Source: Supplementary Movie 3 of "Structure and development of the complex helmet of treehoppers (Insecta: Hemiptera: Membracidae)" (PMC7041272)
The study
The authors examine the helmet, an enlarged pronotum (dorsal part of the first thoracic segment) of adult treehoppers, and how it develops during the last nymphal instar. They use micro-CT, scanning electron microscopy and paraffin sections, mainly in Antianthe expansa, and film the final (imaginal) molt in several species.

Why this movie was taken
It is one of five movies of eclosion, the molt from final instar nymph to adult, each in a different treehopper. This one shows Cladonota sp. from Costa Rica. Late final instar nymphs were collected in the field, brought indoors and recorded with a hand-held digital video camera. The animal is untreated and there are no markers; colours are natural. Single view, with the insect on a plant. About 40 min of recording was compressed into 25 s, so playback is roughly 100 times real speed. There is no clock or scale bar.

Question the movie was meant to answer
What happens to the outer form of the animal, in particular its pronotum, during the final molt, and over what time?

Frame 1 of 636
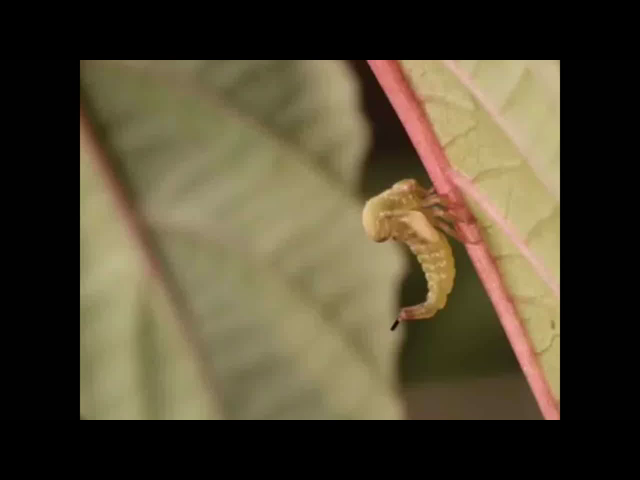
The animal is a Cladonota treehopper at the end of its last nymphal instar, and the part to follow is the pronotum, the dorsal plate of the first thoracic segment, which becomes the adult helmet. In insects generally, the epidermis detaches from the old cuticle before a molt and lays down a larger, soft new cuticle beneath it. Because the old cuticle confines it, that new surface is wrinkled and folded. At ecdysis, muscle contraction and swallowed air raise the hemolymph pressure, splitting the old cuticle along the dorsal midline and then inflating the folded parts before they harden. The movie asks how much of the helmet's form appears in this short unfolding step, rather than by growth.

Here the insect grips the leaf vein with its legs, head uppermost, an anchorage that will let it pull free of its old skin. The pronotum bulges away from the vein as a blunt, rounded, pale lobe, the wing pads are still short, and the segmented abdomen curves outward to a dark-tipped end, probably the anal tube. No split or empty skin can be made out, so the animal is probably just before ecdysis or at its very start. The swollen pale thorax suggests that pressure is already building there, though one frame cannot show this.

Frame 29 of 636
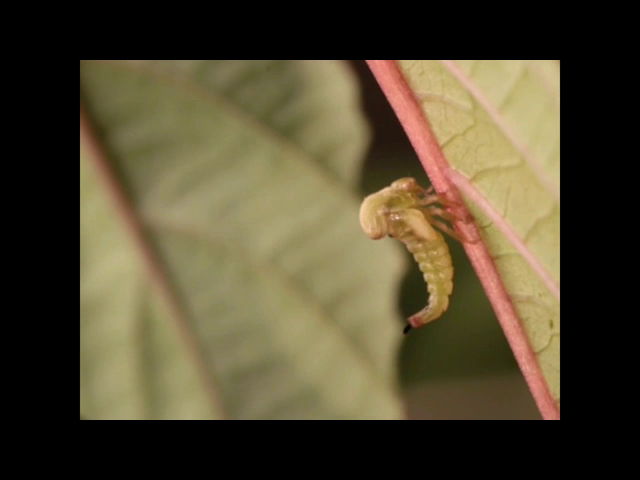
The nymph is working its abdomen while its legs stay fixed on the vein, and the visible change over these roughly two minutes of real time is postural. The abdomen first holds its strong outward curl while the dark tip flicks back and forth. It then partly straightens in one fairly quick move, swinging the tip down toward the vein, and keeps that pose. Contraction of the abdominal muscles probably drives this. In other insects, such movements loosen the old cuticle and push hemolymph forward into the thorax, where the pressure opens the skin.

The pronotal lobe stands out more clearly from the thorax behind it, as a smooth, pale knob overhanging a notch, with shiny tissue beside the wing pad. It has not clearly enlarged. The pale knob could be soft new cuticle starting to bulge through a dorsal split, but no torn edge is visible, so the start of ecdysis remains unproven.

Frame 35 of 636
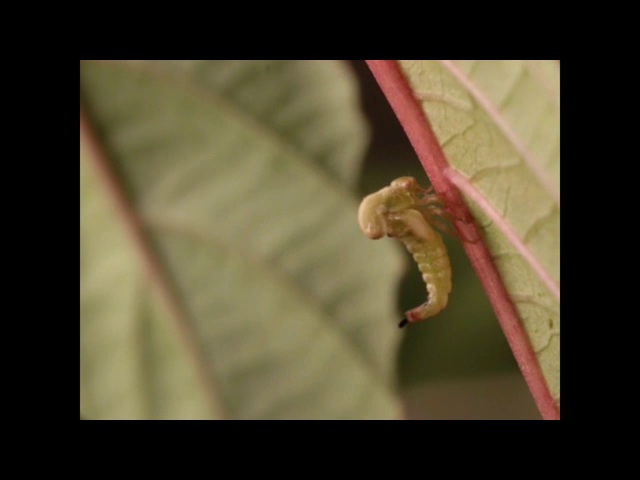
The nymph is still flexing its abdomen. Over roughly 23 seconds of real time it draws the rear segments back into a slightly tighter outward curl. The dark tip, which had swung toward the vein, lifts a little away from it, and most of this shift comes late in the interval. So the straighter pose was not held, as the last note implied, but was one phase of continued bending. Slow contraction of muscles along the outward-facing, dorsal side of the abdomen probably produces the curl. Whether it also pushes hemolymph forward cannot be judged from posture alone.

The pronotal lobe keeps its blunt, down-bent shape and shows no clear enlargement. The legs hold the same grip, and the wing pad does not lengthen. Abdominal movement on this scale therefore comes without visible helmet expansion so far, and there is still no torn cuticle edge to show that ecdysis has begun.

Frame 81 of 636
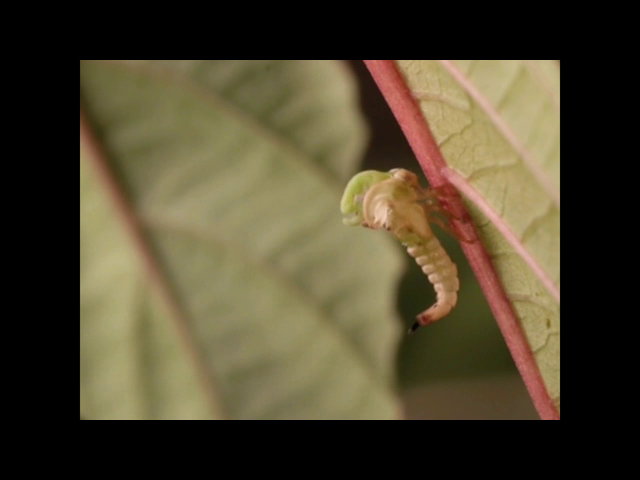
Ecdysis is now clearly under way: the nymphal cuticle has split along the dorsal side of the pronotum, and the new adult pronotum is pushing out. A thin rim of fresh, more vividly coloured tissue shows about halfway through these roughly three minutes of real time, then widens steadily into a smooth, down-curved hood with a paler, notched lobe at its tip. The pale knob was therefore mostly old nymphal cuticle covering the pronotum, not new cuticle bulging through.

The abdomen keeps working throughout. After some small flicks it straightens toward the vein over the first 75 seconds or so, just as the rim appears, then curls outward again in two clear strokes roughly 40 seconds apart while the hood advances. That timing fits abdominal muscles pushing hemolymph forward against the old skin, though the pressure itself is not visible.

The abdomen also loses its body colour and turns pale, leaving colour mainly near its front end. The adult is probably sliding forward inside the skin, so the rear is becoming an empty sheath, while the old legs still hold the vein. The helmet's exposed area grows mainly because it is being uncovered; how much is true inflation cannot yet be separated.

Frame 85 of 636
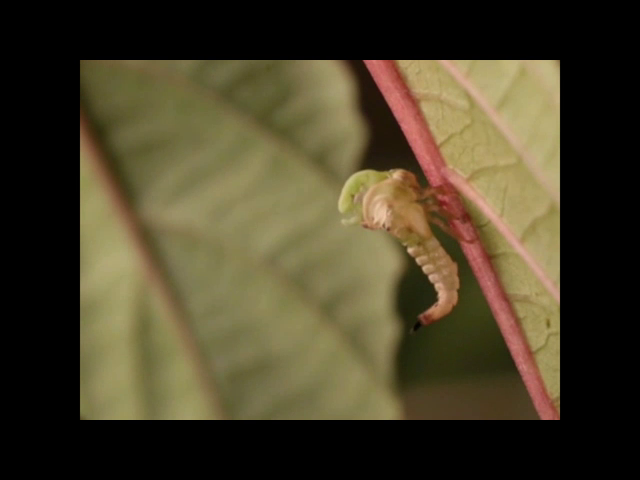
The adult keeps easing out of the nymphal skin, and over these roughly 15 seconds of real time its pronotum moves a little farther outward from the vein. The hood's curved front edge advances slightly while the old legs keep their grip and the abdominal sheath holds its bend. The force is therefore probably coming from movement and hemolymph pressure inside the skin, rather than from further bending of the old abdomen.

The clearest change is at the hood's lower end, where the pale lobe stays near the old cuticle while the hood's tip moves away from it, so the two now look like separate outgrowths of the pronotum. The hood is then probably the horn, and the lobe the start of the posterior process, the pronotum's backward extension; a flap of old cuticle cannot yet be ruled out. The lobe's paler look is partly a change in exposure, so it says little about the tissue. The helmet is still mostly being freed, and this short step gives no clear evidence of inflation.

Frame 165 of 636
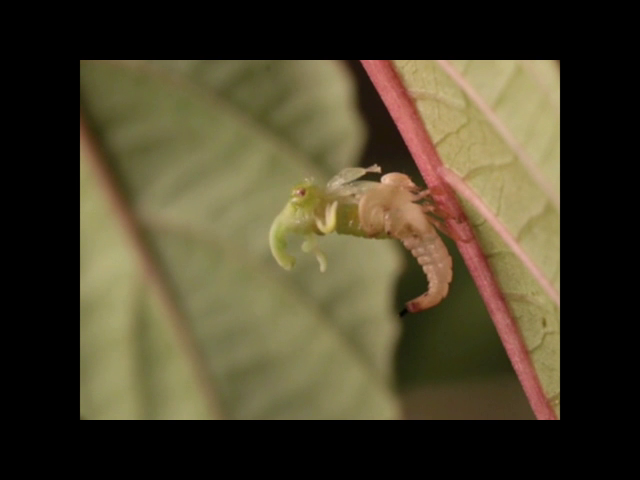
The adult has pulled its front half out of the nymphal skin in roughly five minutes of real time, pronotum first. The head with its dark eye follows, then the appendages. Progress is gradual, then speeds up over the last minute or two as the body arches backward until it projects almost straight out from the vein, helmet hanging down. The old legs still anchor the skin and the abdominal sheath barely changes shape, so the adult is probably driving itself out by pressure and flexing while its own abdomen stays inside as support.

Translucent, jointed-looking structures on the now upward ventral side are probably the soft new legs, and the short yellowish hook beside the thorax is probably a crumpled, uninflated wing.

The pale lobe leaves the skin with the adult as a curled finger on its own stalk, which rules out a flap of old cuticle and fits the soft posterior process of the pronotum. The helmet's arched horn changes little in size: most of the change so far is release, with full inflation apparently still to come.

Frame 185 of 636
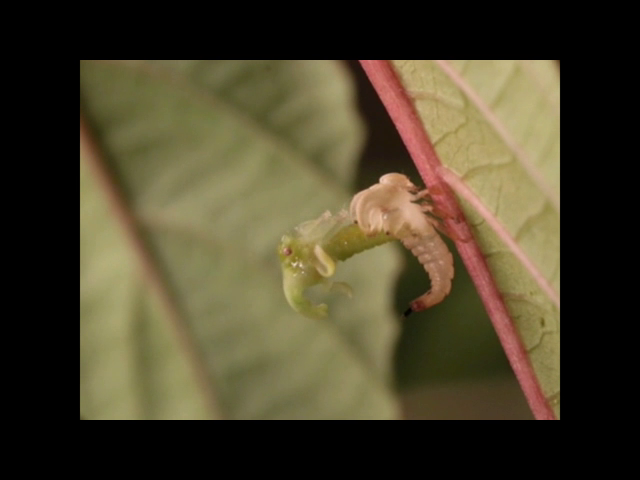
The adult keeps drawing its abdomen out of the nymphal skin and tips backward over roughly 75 seconds of real time, so its head and helmet now hang below the split. The exposed abdomen lengthens only modestly while the body swings steadily downward. Gravity may help, together with bending of the soft body. The empty skin stays clamped to the vein and barely changes, so the hind abdomen, still inside it, is probably what holds the adult.

The pale legs, at first reaching back toward the old skin, gather and fold against the ventral side. They now look free of their sheaths, though still soft. In many other insects a pause follows here while the new legs firm up enough to grip.

The helmet's horn and posterior process swing toward the abdomen largely with the turning body, and the horn does not clearly lengthen. The wing remains a folded hook. Release and reorientation therefore still dominate, with no convincing helmet inflation yet.

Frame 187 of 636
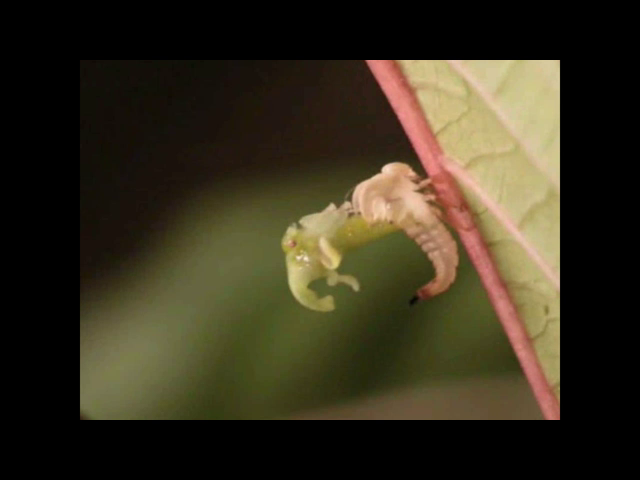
The adult is still hanging from the nymphal skin by its hind abdomen, and nothing convincing has changed in its form. The backdrop, framing and exposure all change abruptly here, so the recording was probably restarted and more time may have passed than the frame count suggests, but head, horn and exposed abdomen keep nearly the same arrangement across the break.

The helmet's horn reaches just as far from the eye as before and keeps its arch. Its blunt tip and the hooked posterior process behind it stand out more sharply, and the horn looks slightly thicker, but pale tissue is easier to see against the darker background, so this is not good evidence of inflation. The folded wing also keeps its size.

The soft legs remain folded against the ventral side, and no more abdomen has slid free. Emergence therefore seems to have paused, perhaps while the leg cuticle firms.

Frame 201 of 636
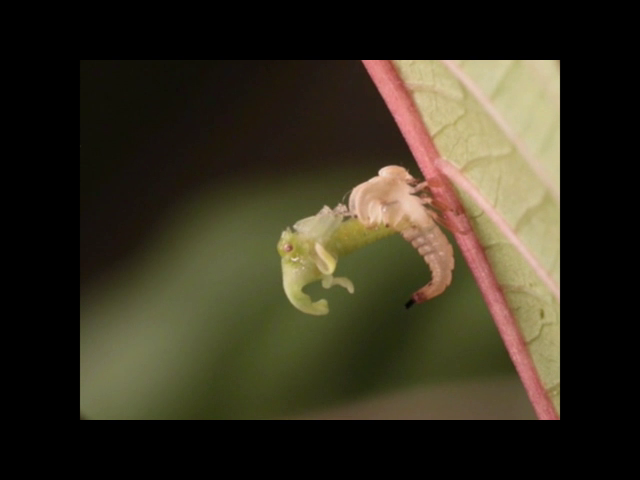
The adult is resting partway out of its nymphal skin, with no clear progress over these roughly 50 seconds of real time. The same length of abdomen stays exposed, with its hind end still held inside the skin near the base of the old abdomen, and the empty legs keep their grip on the vein. The small shift of animal, skin and vein together is camera movement. The soft legs stay bunched over the ventral side and do not reach for the skin or leaf, which fits a pause while their cuticle stiffens, though firmness cannot be seen directly.

The helmet's horn and hooked posterior process keep their size and curvature, and the wing remains a short folded pad. The horn therefore stays at the compact size it had on leaving the skin, and sustained expansion may have to wait until the adult is free.

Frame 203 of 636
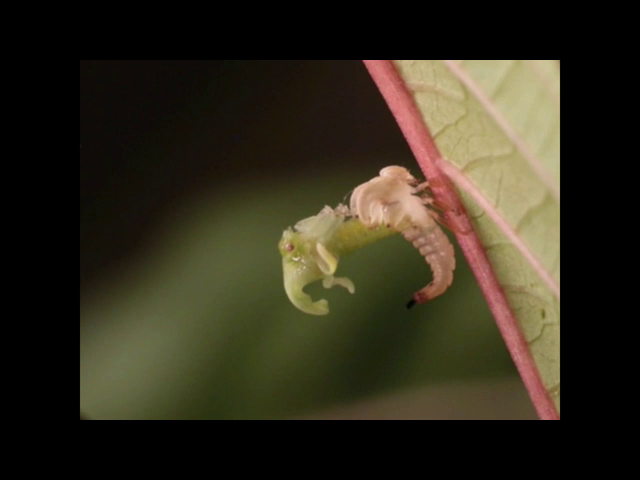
The adult stays paused partway out of its skin, with no visible progress over these roughly eight seconds of real time, or longer if the drop in exposure marks a restarted recording. The helmet's horn, its hooked posterior process and the folded wing keep their shape, the soft legs stay bunched against the ventral side, and no more abdomen slides free. Adult, skin and vein shift together very slightly, which is camera or leaf movement rather than effort by the animal. So short a hold neither supports nor rules out slow stiffening of the leg cuticle, but it again shows no helmet inflation.

Greenish body tissue can be followed only to about the base of the old abdomen, and the sheath beyond looks pale and empty, so the adult is probably held mainly by its abdominal tip near that junction.

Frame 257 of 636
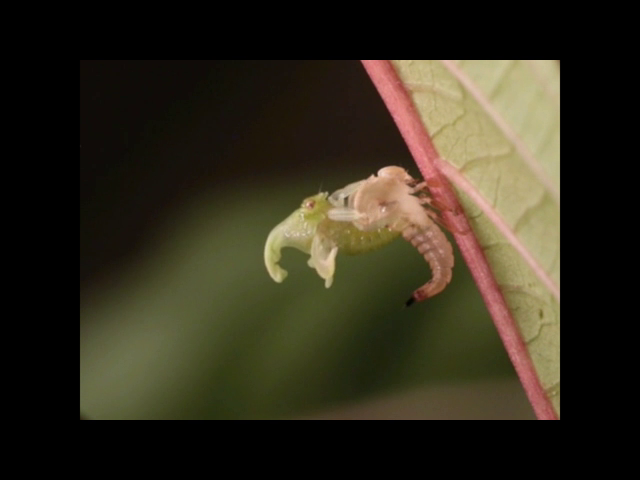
The adult ends its pause and uses its new legs, curling up toward the empty skin and reaching onto its thorax. For about the first 100 seconds of this roughly three and a half minutes of real time it barely moves. The bunched legs then unfold, and by the end they stretch straight from the body to the old skin. This supports the earlier guess that the pause let the leg cuticle firm up, since the legs now hold a straight shape and probably grip.

The head rises toward the skin as the exposed abdomen bends, becoming shorter and plumper in profile. Muscle contraction probably drives this, with the hind end still held in the sheath. A foothold on the skin would let the adult draw that end out without falling.

The helmet's horn swings outward with the body but does not clearly enlarge, and the posterior process now hangs partly behind the wing. The wing looks somewhat broader, perhaps beginning to unfold, though the turn of the body could contribute.

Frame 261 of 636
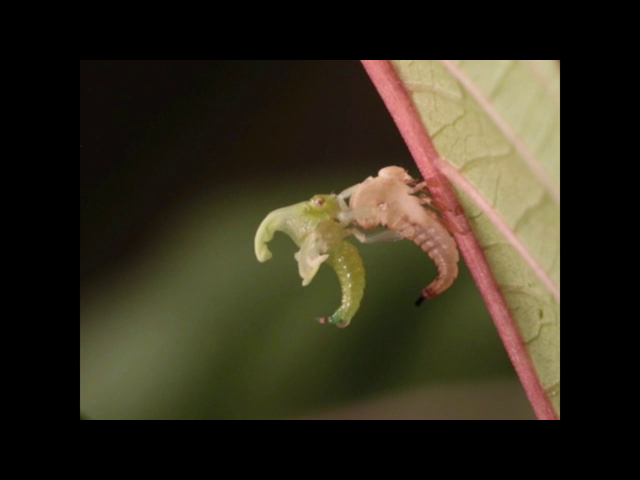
The adult frees its abdomen from the nymphal skin and now hangs from it by its new legs, completing its withdrawal in roughly 15 seconds of real time. The abdominal tip slips out first, beside the base of the old abdomen. The freed abdomen then swings down and away within a few seconds, hanging in a curve with its dark tip bent forward, and holds that pose. Gravity probably supplies much of the swing once the tip loses its hold, with abdominal muscles helping to pull it out and curl it.

The legs now carry the whole body, which strongly supports the idea that the pause let their cuticle stiffen. A long, bent leg, probably a hind leg, has also come into view reaching to the old abdomen. Only a short extra length of abdomen appears on release, consistent with a hold mainly at its tip.

The helmet's horn lifts with the turning body but does not enlarge, and the wing stays crumpled. Release is thus finished before any sustained inflation.

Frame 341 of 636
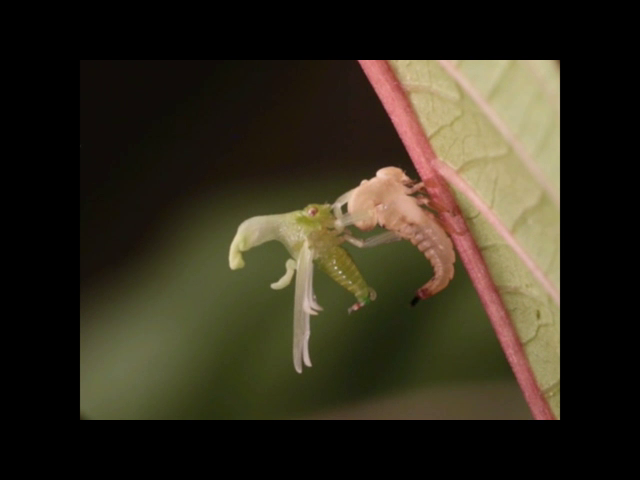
The freed adult is now inflating its soft outgrowths, and within about five minutes of real time its wings more than double in length. They extend steadily from crumpled pads into straight, translucent blades that hang down; the tips unroll on the way, though small folds remain along the hind edges. Over the same period the abdomen uncurls, shortens and tapers. This fits abdominal contraction pushing hemolymph forward into the thorax and wings, with gravity perhaps helping them hang straight, although the flow itself is not visible.

The helmet now gives its first convincing sign of inflation: the horn gradually reaches farther from the eye, its base thickens, and its strong arch opens, while the tip stays bent and wrinkled. The body's posture changes too little to account for this. The posterior process reappears late as a curled finger, mainly because the narrowing profile of the wings uncovers it, so its own growth is uncertain. The legs keep holding the empty skin, supporting the view that sustained expansion begins after release.

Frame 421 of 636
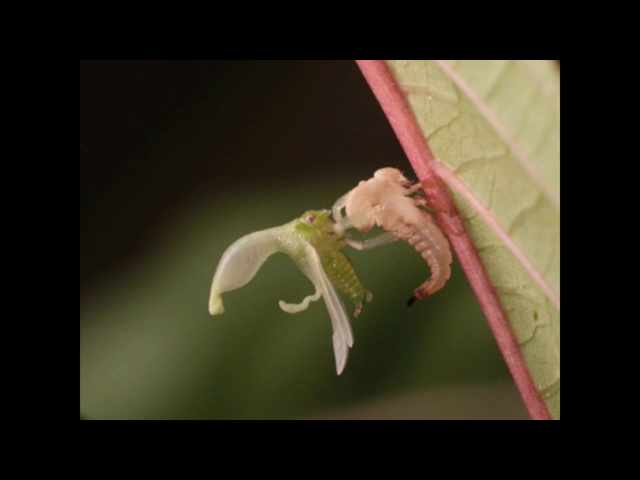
The helmet has become the main site of inflation. Over roughly five minutes of real time its horn reaches about 40% farther from the eye and swells into a translucent, bulb-like chamber. Expansion advances from the base outward: the smooth, clear part lengthens while the opaque, crumpled tip shrinks to a small cap. This fits hemolymph pressure opening folded cuticle, with the tip opaque probably because its folds are still packed. Five minutes is too short for growth by cell division to explain the change.

The posterior process now also clearly extends, settling the doubt in the last note. Its base stretches backward along the body and its stalk forms a kinked S, while the finger-like end stays curled, so it too seems to unfold from base to tip.

The wings barely lengthen further; they swing toward the abdomen and their separate blades come together as their folds smooth. The abdomen shortens slightly, consistent with fluid continuing to move forward, and the legs keep their hold on the empty skin.

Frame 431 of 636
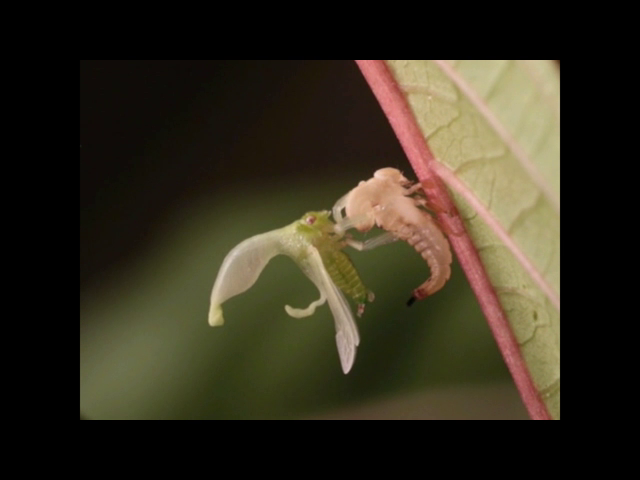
The adult keeps inflating its helmet, and the horn is now gaining length more than girth. Over roughly 40 seconds of real time its tip moves about 6% farther from the eye, at a fairly even pace, while the head and legs keep nearly the same place. The translucent chamber lengthens and carries the opaque, crumpled cap ahead of it without widening. The cap hardly shrinks, so this step probably opens or stretches cuticle just behind it, with the cap's own folds still packed. Sustained hemolymph pressure remains the likely drive.

The posterior process shifts backward beside the wing and its kinks loosen slightly, which fits continued unfolding, although its end stays curled.

The wings swing a little toward the abdomen in the first several seconds, showing a broader outer part, then hold that position without lengthening. This may be a brief muscular adjustment or a small gap in filming, more than expansion. The abdomen does not clearly shorten, so this brief step gives no direct sign of further fluid transfer from it.

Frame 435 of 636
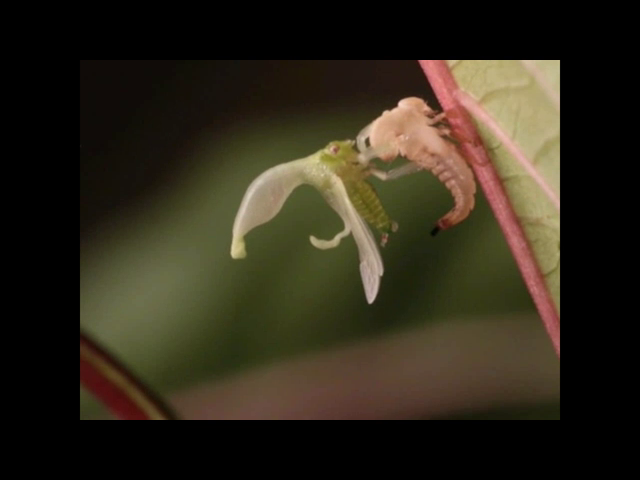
The adult keeps extending its horn slowly over these roughly 15 seconds of real time: the tip ends about 2% farther from the eye. One such step is close to the measurement error, but it continues the gain of the preceding 40 seconds at about the same rate, so inflation has probably not stalled. The large apparent displacement is camera reframing, because adult, empty skin and vein move together, and the accompanying drop in exposure suggests a restarted recording, so slightly more time may have passed.

The horn keeps its translucent chamber and opaque, crumpled cap, and the posterior process its kinked stalk and curled end. The wings and abdomen hold their length and angle, so the earlier backward swing of the wings was a brief adjustment rather than a continuing movement. The chamber stays full without sagging, so hemolymph pressure is probably being sustained, although early stiffening of the cuticle could also help hold its shape. The legs still carry the body from the empty skin.

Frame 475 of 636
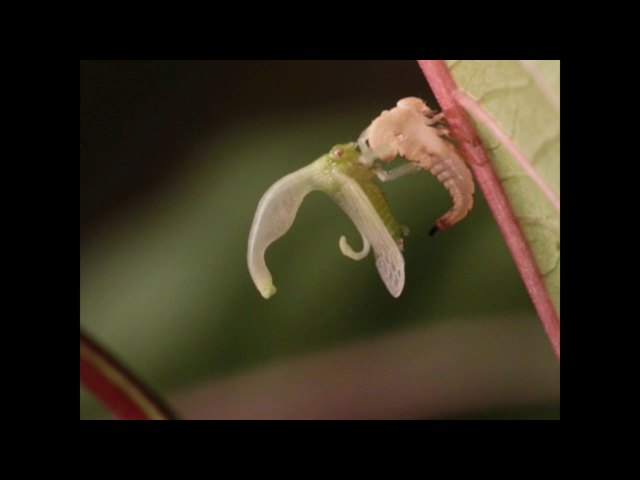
The adult keeps inflating its helmet. Over roughly two and a half minutes of real time, the horn's tip moves about 12% farther from the eye, and more along its curve. The gain is mostly beyond the bulb: a smooth, translucent neck lengthens steadily while the opaque, crumpled cap shrinks. The cap's folds are thus probably now opening under hemolymph pressure, continuing the base-to-tip sequence. The bulb does not widen, and the new outer part bends back toward the body, perhaps because its sides unfold unequally; gravity alone would not easily explain that direction.

The posterior process loses the kinks in its stalk and becomes a smooth hook, mainly in the first half, with its end still curled.

The wings settle against the abdomen and show a broader, veined outer part without clearly lengthening, so flattening and turning probably both contribute. The legs still carry the adult from the empty skin.

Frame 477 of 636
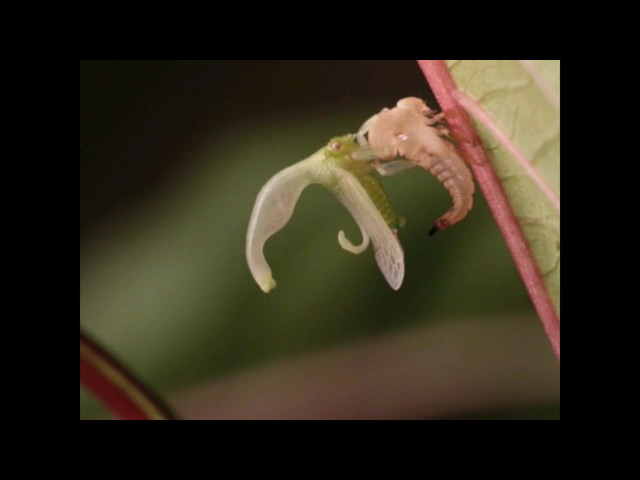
The adult shifts its hold on the empty skin, raising its whole body by roughly half an eye's width within the first few seconds of this roughly eight-second interval, then holding still. Skin and leaf vein stay fixed, so this is real movement and not reframing. The front leg reaching the skin becomes more nearly horizontal and the bent hind leg changes its angle, so leg muscles probably flexed to pull the body up. The jump is abrupt enough that a short gap in filming is possible. Either way, the leg cuticle is now stiff enough to let the adult reposition its weight as well as hang.

The helmet is carried along without expanding: the horn's tip keeps its distance from the eye, the crumpled cap its size, and the posterior process its hook. The wings move with the body, and the abdominal tip shifts slightly closer to them. So brief a hold does not show that inflation has stopped.

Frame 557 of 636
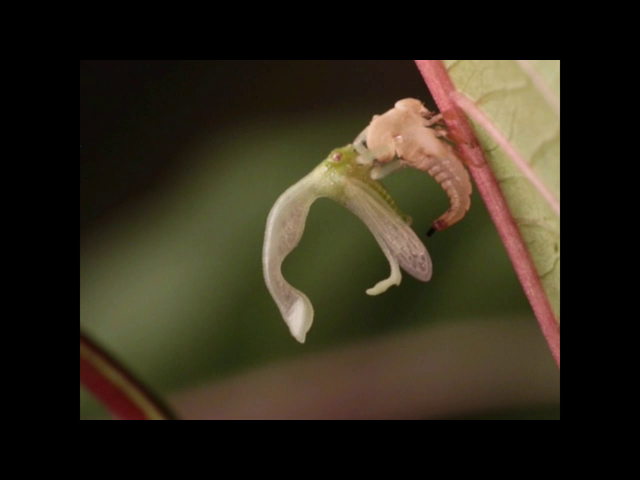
The adult's horn completes its base-to-tip unfolding during roughly five minutes of real time: its tip moves about 17% farther from the eye, then slows to almost no gain in the last minute. The opaque, crumpled cap gives way around midway to a second swelling, a smooth, pale terminal paddle. Its folds have therefore probably opened under hemolymph pressure, although the horn may still be reshaping. The first bulb becomes slightly slimmer, perhaps because some fluid or slack cuticle shifts outward.

The posterior process now changes most late in the interval. Its stalk lengthens backward along the wings while the hooked end opens to a right angle and then wider, so it lags behind the horn.

The wings swing farther over the abdomen and look broader without lengthening, approaching a resting position. The body sinks back by about an eye's width, mostly early on, so the recent lift was temporary. The legs still hold the skin. No obvious darkening shows, so tanning cannot yet be judged.

